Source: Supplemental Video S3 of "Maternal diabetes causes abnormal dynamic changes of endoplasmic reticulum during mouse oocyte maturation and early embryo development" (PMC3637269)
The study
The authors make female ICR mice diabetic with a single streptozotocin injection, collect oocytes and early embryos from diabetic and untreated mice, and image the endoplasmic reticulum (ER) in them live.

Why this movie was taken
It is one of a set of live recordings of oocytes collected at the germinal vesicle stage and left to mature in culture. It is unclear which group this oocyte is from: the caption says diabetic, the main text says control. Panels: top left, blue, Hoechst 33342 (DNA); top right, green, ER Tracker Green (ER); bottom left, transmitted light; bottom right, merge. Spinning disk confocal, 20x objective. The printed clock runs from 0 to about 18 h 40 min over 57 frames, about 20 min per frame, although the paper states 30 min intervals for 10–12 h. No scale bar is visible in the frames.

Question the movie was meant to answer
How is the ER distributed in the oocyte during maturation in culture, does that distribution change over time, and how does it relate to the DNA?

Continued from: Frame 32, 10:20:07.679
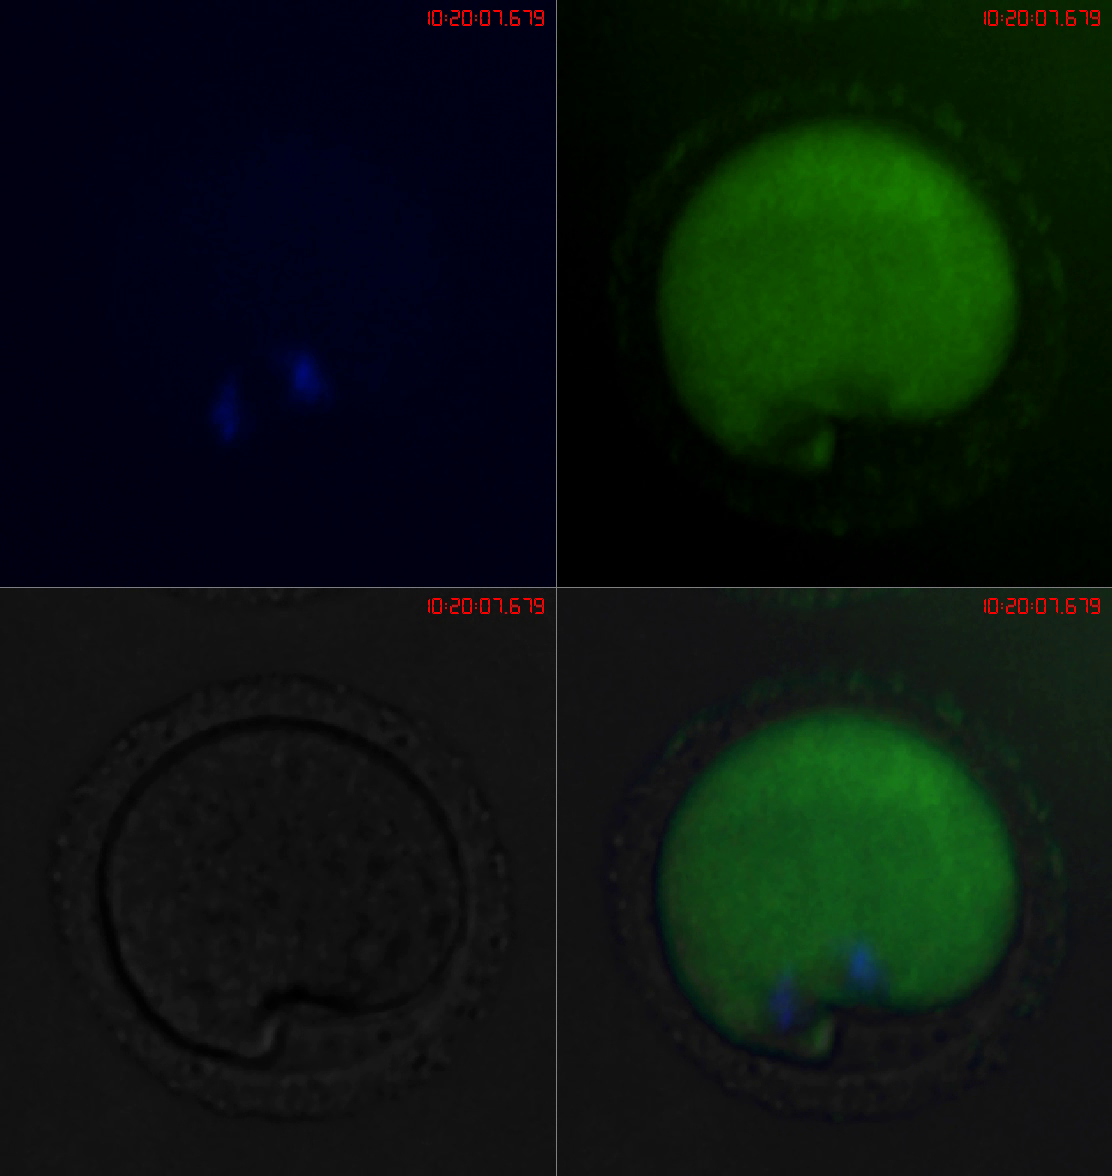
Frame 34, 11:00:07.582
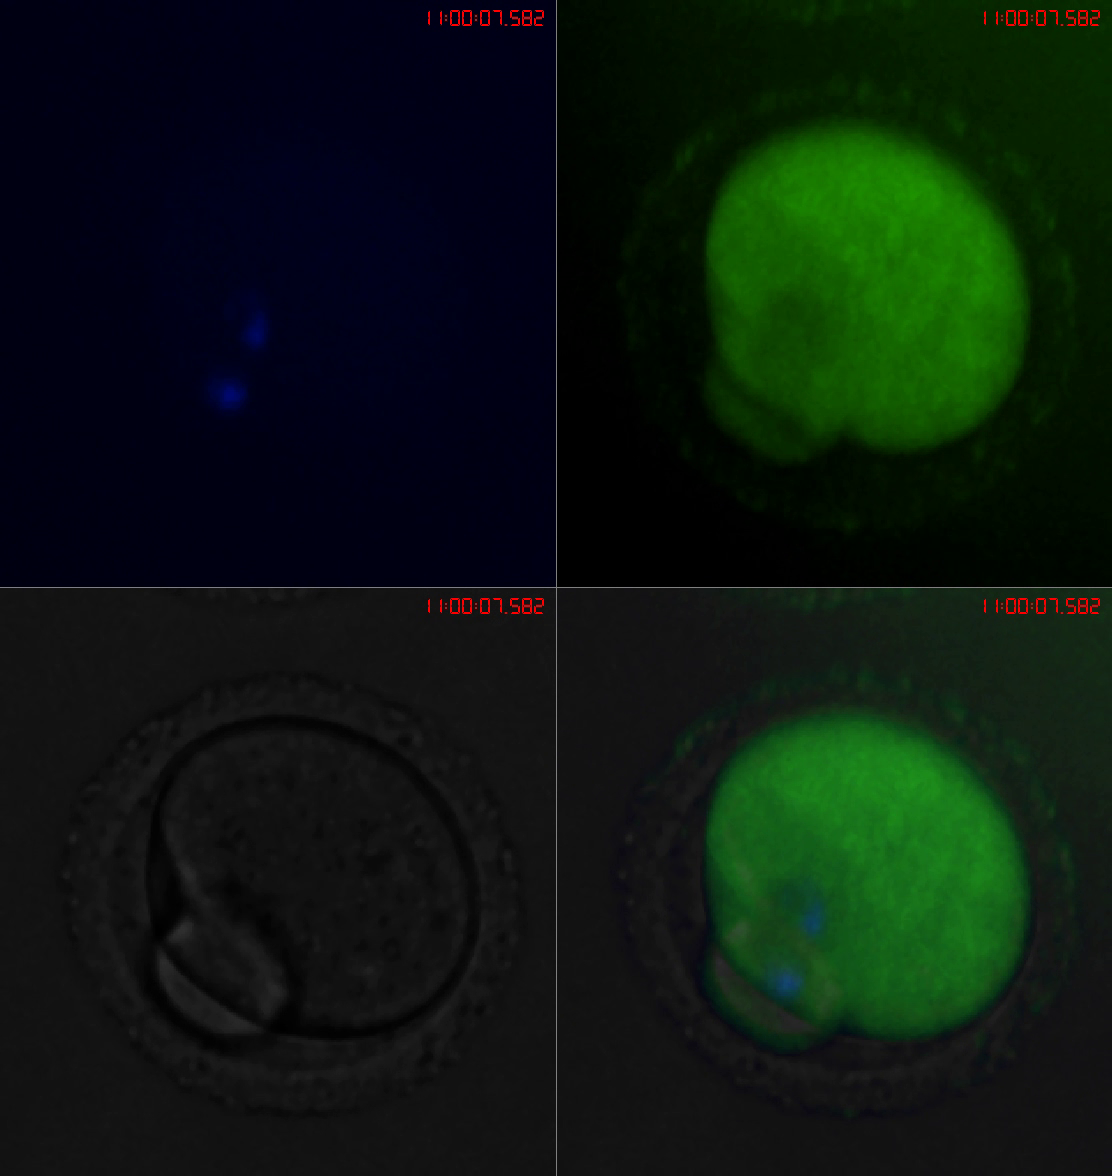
The oocyte is pinching off its first polar body, finishing a strongly unequal division. By 10 h 40 the cleft has cut behind one chromosome mass, leaving a long, flattened lobe. By 11 h that lobe has drawn into a compact cap, partly overlapping the oocyte in this view, and space has opened beside the oocyte under the zona. The contractile ring probably closes as cytoplasm flows back into the oocyte, preserving its stores, though viewing angle could exaggerate the shrinkage. Whether the bridge is severed cannot be resolved.

The line joining the two Hoechst-stained masses swings from near-parallel to steeply inclined to the cortex, while their apparent separation falls slightly. One-sided furrowing probably rotates the anaphase spindle, as happens in mouse meiosis II, sending one set outward and the other inward.

The retained chromosomes lie beside an ER-poor zone, perhaps spindle remnant. The polar body's ER signal is weaker than the oocyte's, although thickness and focus contribute, and the cortical ER patch is no longer distinct.

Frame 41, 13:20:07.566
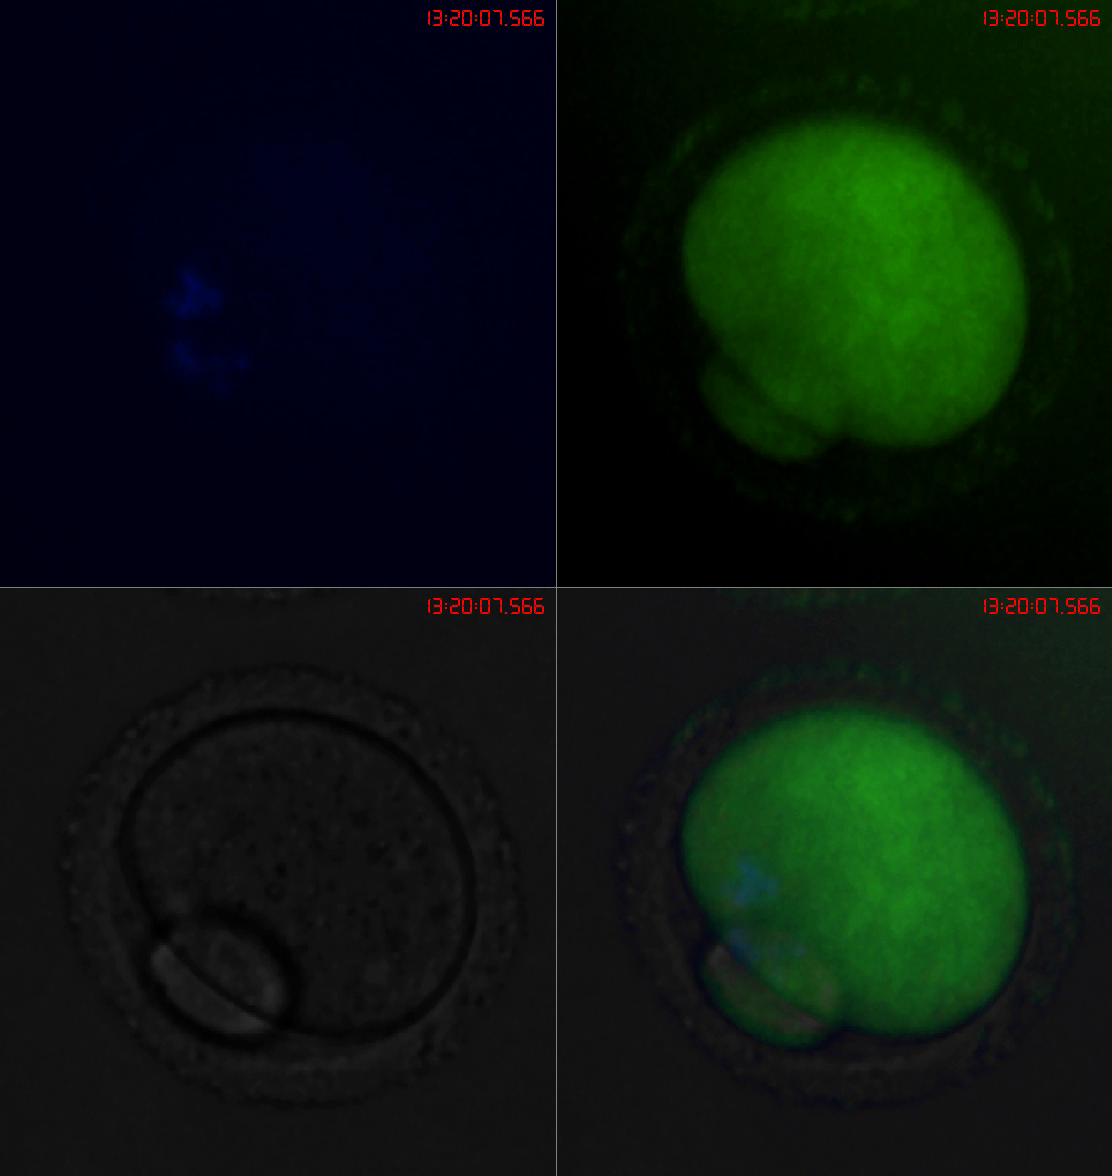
The oocyte has rounded up after its first division and is probably entering meiosis II without rebuilding a nucleus. The polar body separates into a distinct cap by about 11 h 20–11 h 40, and the hollow beside it then fills until the oocyte's outline is smooth by about 12 h 40, as expected when cortical contraction relaxes. Whether the bridge is cut remains unresolved.

The polar body's DNA loosens first: it dims and broadens by about 12 h, then stretches to roughly one and a half times its earlier length by 12 h 40–13 h. The retained mass keeps a compact core until about 12 h 20, then breaks into clumps by 12 h 40 and remains so. It also shifts toward the cortex beside the polar body. In other mouse oocytes, CDK1 activity rises again without an intervening S phase, and chromosomes disperse before aligning on the metaphase II spindle; that probably explains the retained clumps, although defocus may exaggerate their spread. The polar body's set probably scatters without effective alignment.

ER remains sparser near the retained chromosomes than deeper inside. The discrete ER-poor zone fades, perhaps as the old spindle disassembles. Neither a new perispindle ER ring nor cortical clusters are visible, though small clusters could be unresolved.

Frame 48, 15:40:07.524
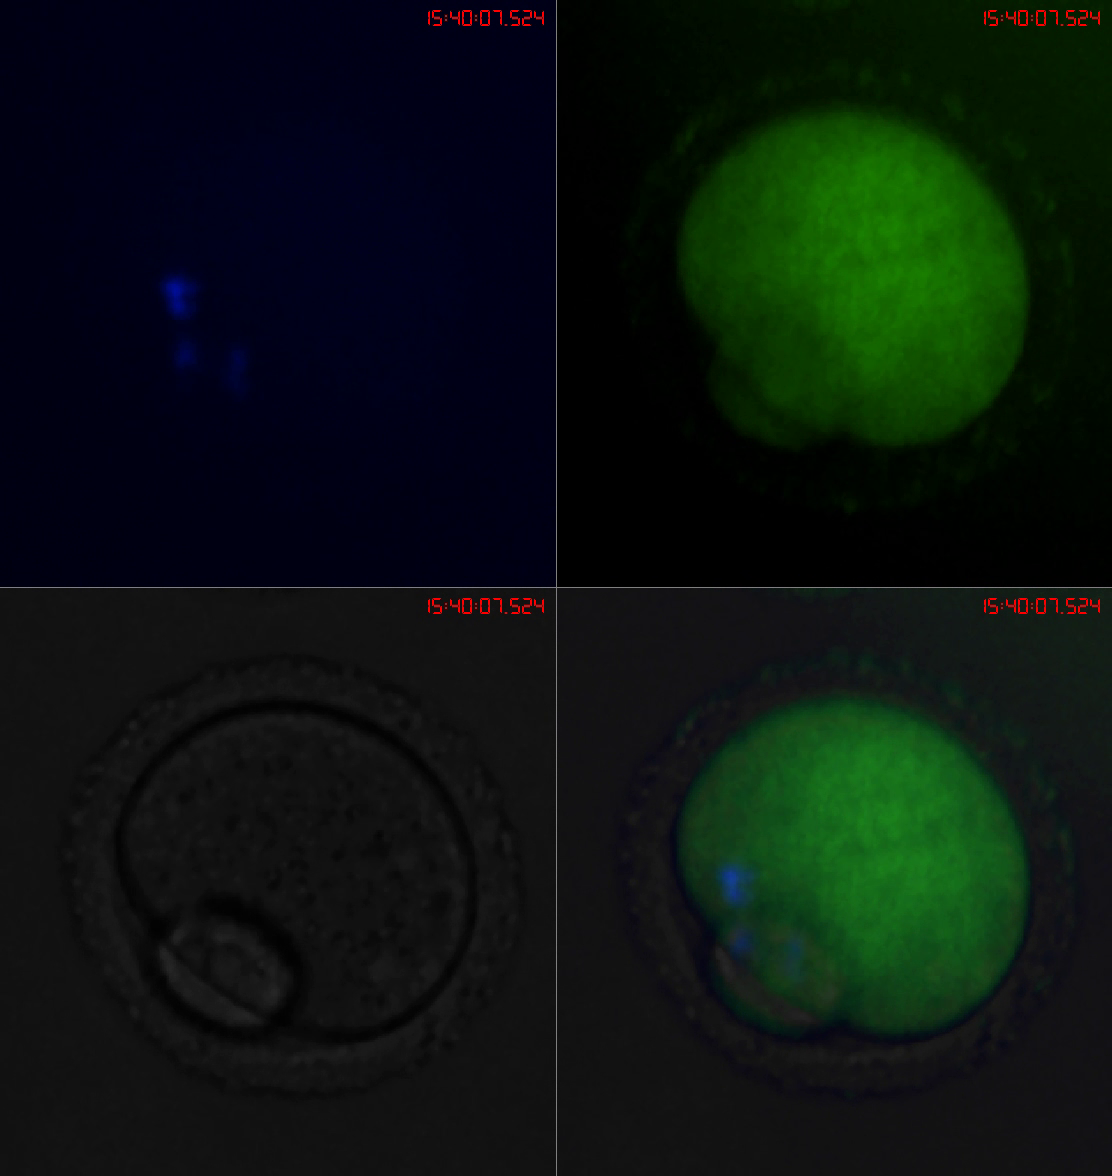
The oocyte is probably gathering its retained chromosomes onto a metaphase II plate, the stage at which a mouse egg normally waits for sperm. The loose Hoechst-stained clumps become compact by about 14 h, then form a smaller, brighter, slightly elongated mass that ends nearer the cortex beside the polar body. Bipolar spindle microtubules probably drive this alignment. In other mouse oocytes, Arp2/3-driven actin flow holds the metaphase II spindle against the cortex, but neither structure is labelled here, so arrest itself is not proven.

The polar body's chromosomes behave differently. Their stretched mass separates into two clumps by about 14 h 20, and by 15 h 40 the clump farther from the oocyte's set has narrowed into a short bar. Scattering without a shared plate would explain the split; the bar could also be chromosomes lined up on a small local spindle. Because the cells overlap, the clump nearest the oocyte's set cannot be assigned with certainty.

ER stays sparse around the retained chromosomes and richer in the oocyte's interior. No new perispindle ring or cortical clusters are resolved; healthy metaphase II eggs usually have such clusters, but their absence in this blurred section does not establish a defect.

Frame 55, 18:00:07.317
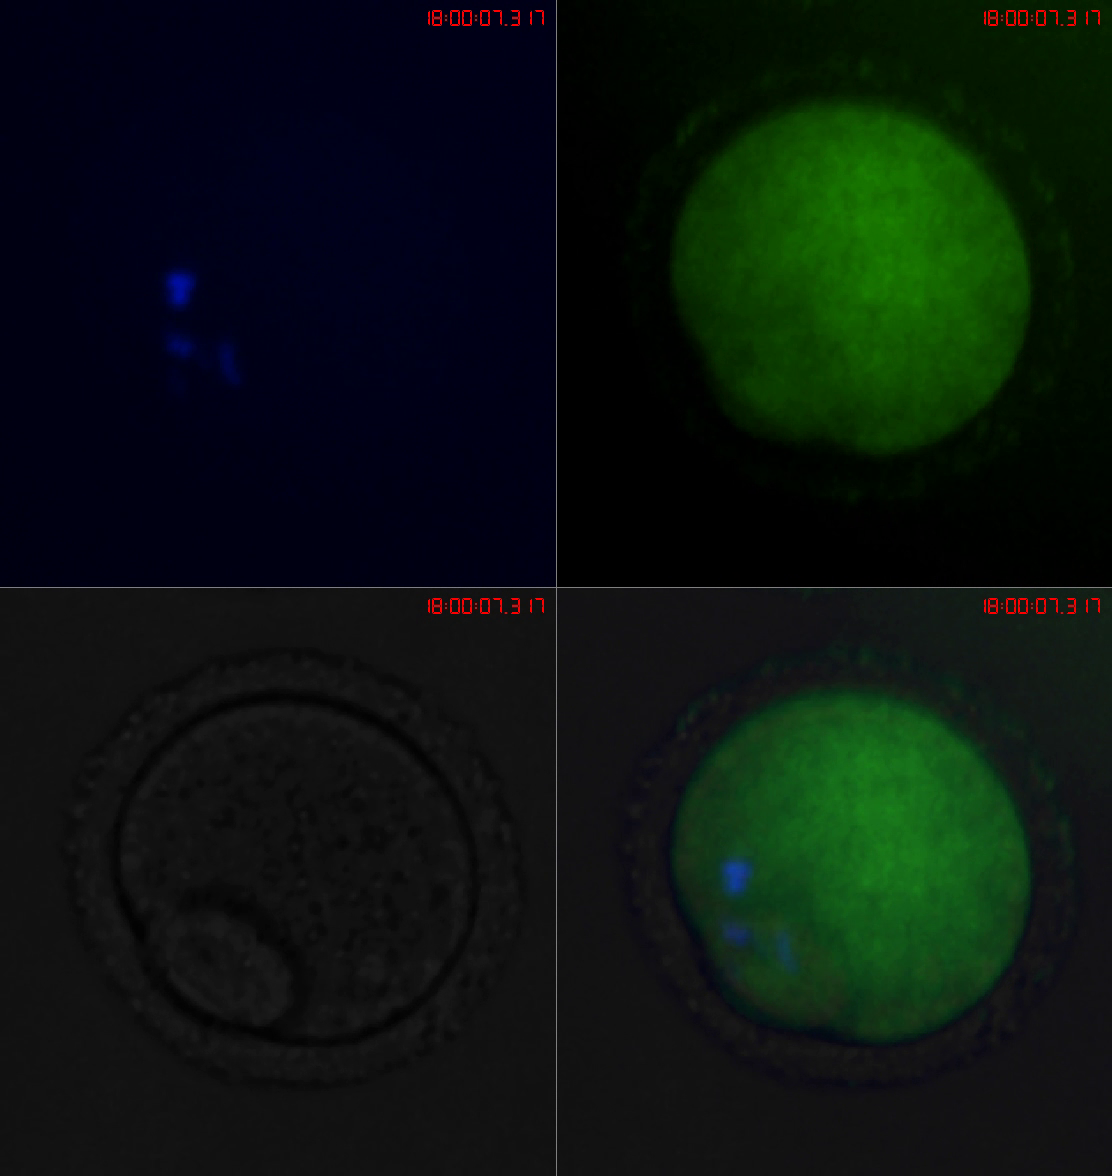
The oocyte is probably holding in metaphase II arrest. Its Hoechst-stained chromosomes stay in one compact mass near the cortex beside the polar body for more than 2 h, tightening slightly without splitting, decondensing or prompting a second polar body. In other mouse eggs, Emi2 restrains APC/C and Mos-MAPK signalling supports the arrest until sperm-triggered calcium rises release it; this steadiness fits that control, though neither the spindle nor these proteins are labelled.

The egg rounds out beside its polar body and increasingly overlaps it. Between about 15 h 40 and 18 h the egg's edge advances toward the zona across the polar body, which keeps nearly the same size and position, so the part lying clear of the egg more than halves and the notch becomes shallow, mostly by 17 h 20. The polar body's outline loses contrast while the egg's own edge does not, as expected if the two come to overlap; relaxation of the egg cortex or a slight roll within the zona could produce this. The polar body's persisting boundary and separate DNA clumps argue against reabsorption.

ER remains sparser near the retained chromosomes and fuller in the interior, so the strong perinuclear gathering of meiosis I still has no visible counterpart here. Cortical clusters remain unresolved.

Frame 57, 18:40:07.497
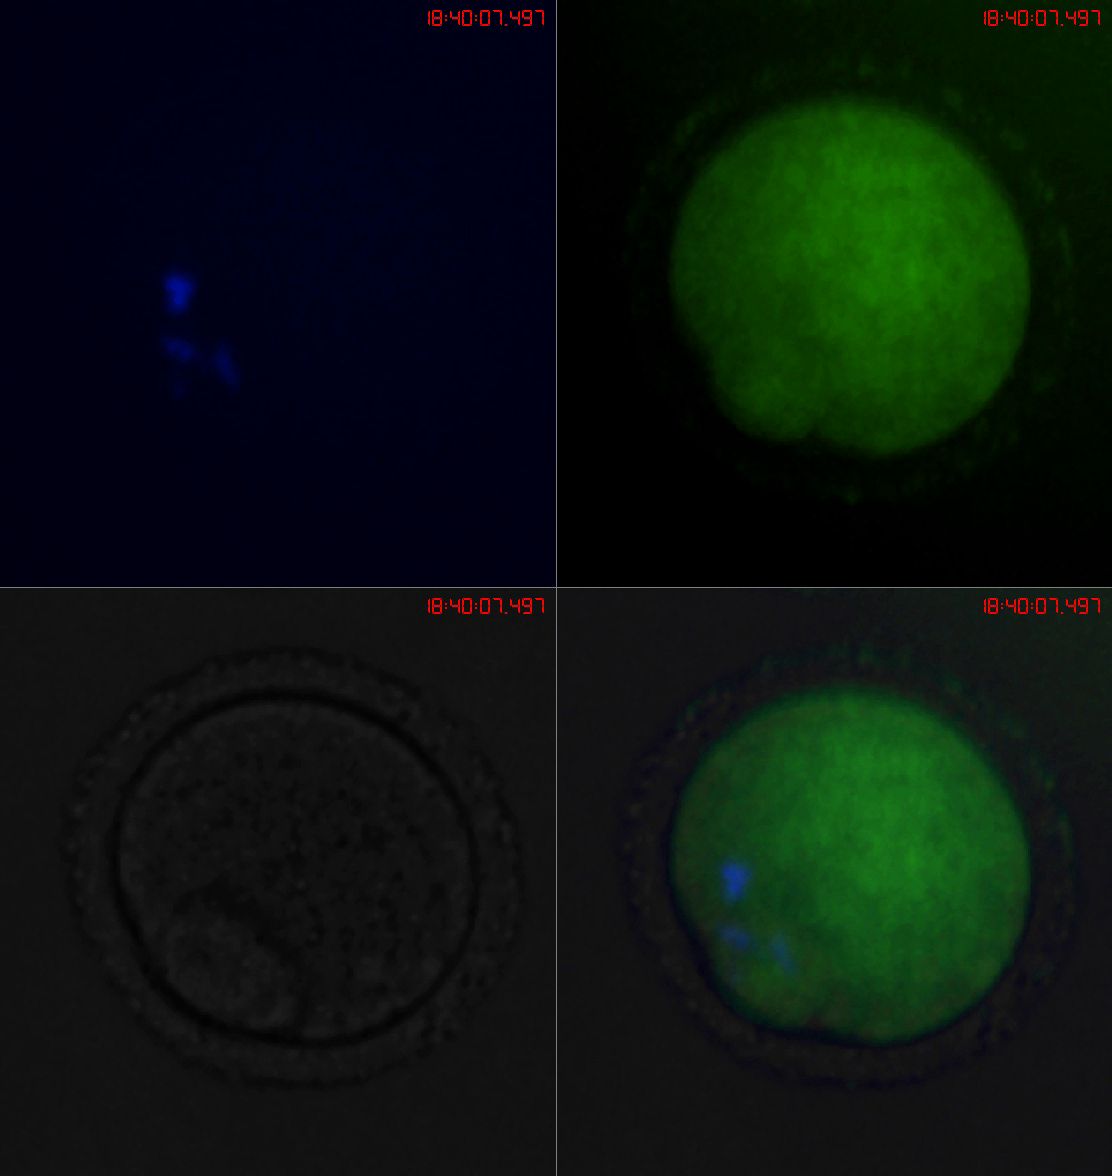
The egg remains in what is probably metaphase II arrest as the recording ends. Its chromosomes stay in one compact, Hoechst-stained mass near the cortex beside the polar body, with no anaphase, second polar body or pronucleus, so there is no sign of spontaneous activation.

The polar body now shows slightly more ER Tracker signal, and the notch separating it from the egg is clearer in the ER channel, while its transmitted-light outline almost disappears inside the egg's outline. A small focus shift and the egg's overlap, which adds its own out-of-focus ER signal, probably explain these changes, as the DNA clumps barely move. They therefore need not mean that the polar body gains ER; it already contained ER when it first stood clear of the egg.

Over the whole recording, ER is most strongly organized around the DNA in meiosis I, then becomes sparse beside the metaphase II chromosomes and fuller in the interior. Cortical clusters are never resolved, and this one oocyte of uncertain origin cannot show whether diabetes altered that pattern.

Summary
A mouse oocyte completes one very unequal division without rebuilding a nucleus, keeping nearly all its cytoplasm for the egg. Here the ER was nearly even at the start. By 1 h it gathered beside the DNA, and by 3 h 20–4 h it formed an incomplete shell around ten or more separate Hoechst-stained clumps, so nuclear envelope breakdown had probably already occurred, at an unresolved time. Between 4 h and 6 h 20 the inside of the shell lost ER, the chromosomes drew together, and both approached the cortex after 5 h 40. A chromosome bar, probably the metaphase I plate, formed by about 7 h 20, with one body briefly off it at 7 h 40, and turned by 9 h, so the unlabelled spindle lay near-parallel to the cortex. Chromosomes separated between 10 h and 10 h 20 as a one-sided furrow cut in. The polar body was a distinct cap by 11 h 40. The retained chromosomes loosened by 12 h 40, compacted from about 14 h and stayed compact to 18 h 40, consistent with metaphase II arrest.

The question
The movie answers partly. The ER distribution does change and follows the DNA during meiosis I: even at 0 h, a patchy, one-sided mass at 1 h, a partial shell by 3 h 20–4 h, and a rim around an increasingly ER-poor zone that travels with the chromosomes at 6 h 20 and lines the probable spindle at 8–9 h 40. This shell loses definition around anaphase (10–10 h 20). From 13 h 20 to 18 h 40, ER is sparser beside the retained chromosomes and fuller in the interior, and the polar body also contains ER. Cortical clusters are not resolved, but single, shifting focal planes cannot exclude them.

The companion movies help little with diabetes. The captioned diabetic oocyte, filmed on the same clock, also gathered one ER mass beside its DNA but showed no shell and no polar body by 18 h 40. The oocytes in the movie not captioned as diabetic kept intact GVs for 10 h, so they offer no maturing control. One oocyte of uncertain origin cannot show an effect of diabetes.

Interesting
First, the spindle apparently turned near-parallel to the cortex before anaphase, the furrow cut from one side, and the DNA axis then swung outward. Meiosis I may tolerate poor orientation by rotating during cleavage, as in meiosis II, where a one-sided furrow helps rotate the spindle (PMC3179692). I am moderately sure; 3D imaging of tubulin, actin and DNA in many oocytes, with RhoA or myosin inhibition, would test this.

Second, a cortical ER patch followed the near edge of the chromosome plate, lay where the cortex became pointed by 9 h 40, then sat at the lobe's tip beside the furrow at 10 h 20. Chromosome signals may locally anchor ER, or the cortex may simply carry it. The association is fairly clear, its cause uncertain; a second ER marker with Ran or actin perturbation could separate these.

Third, the polar body's DNA loosened before the egg's and separated into two clumps by 14 h 20, one of them later a short bar, while the egg's set compacted. The polar body may lack one effective spindle. I have low to moderate confidence because the cells overlap; labelling kinetochores and tubulin in 3D would tell.

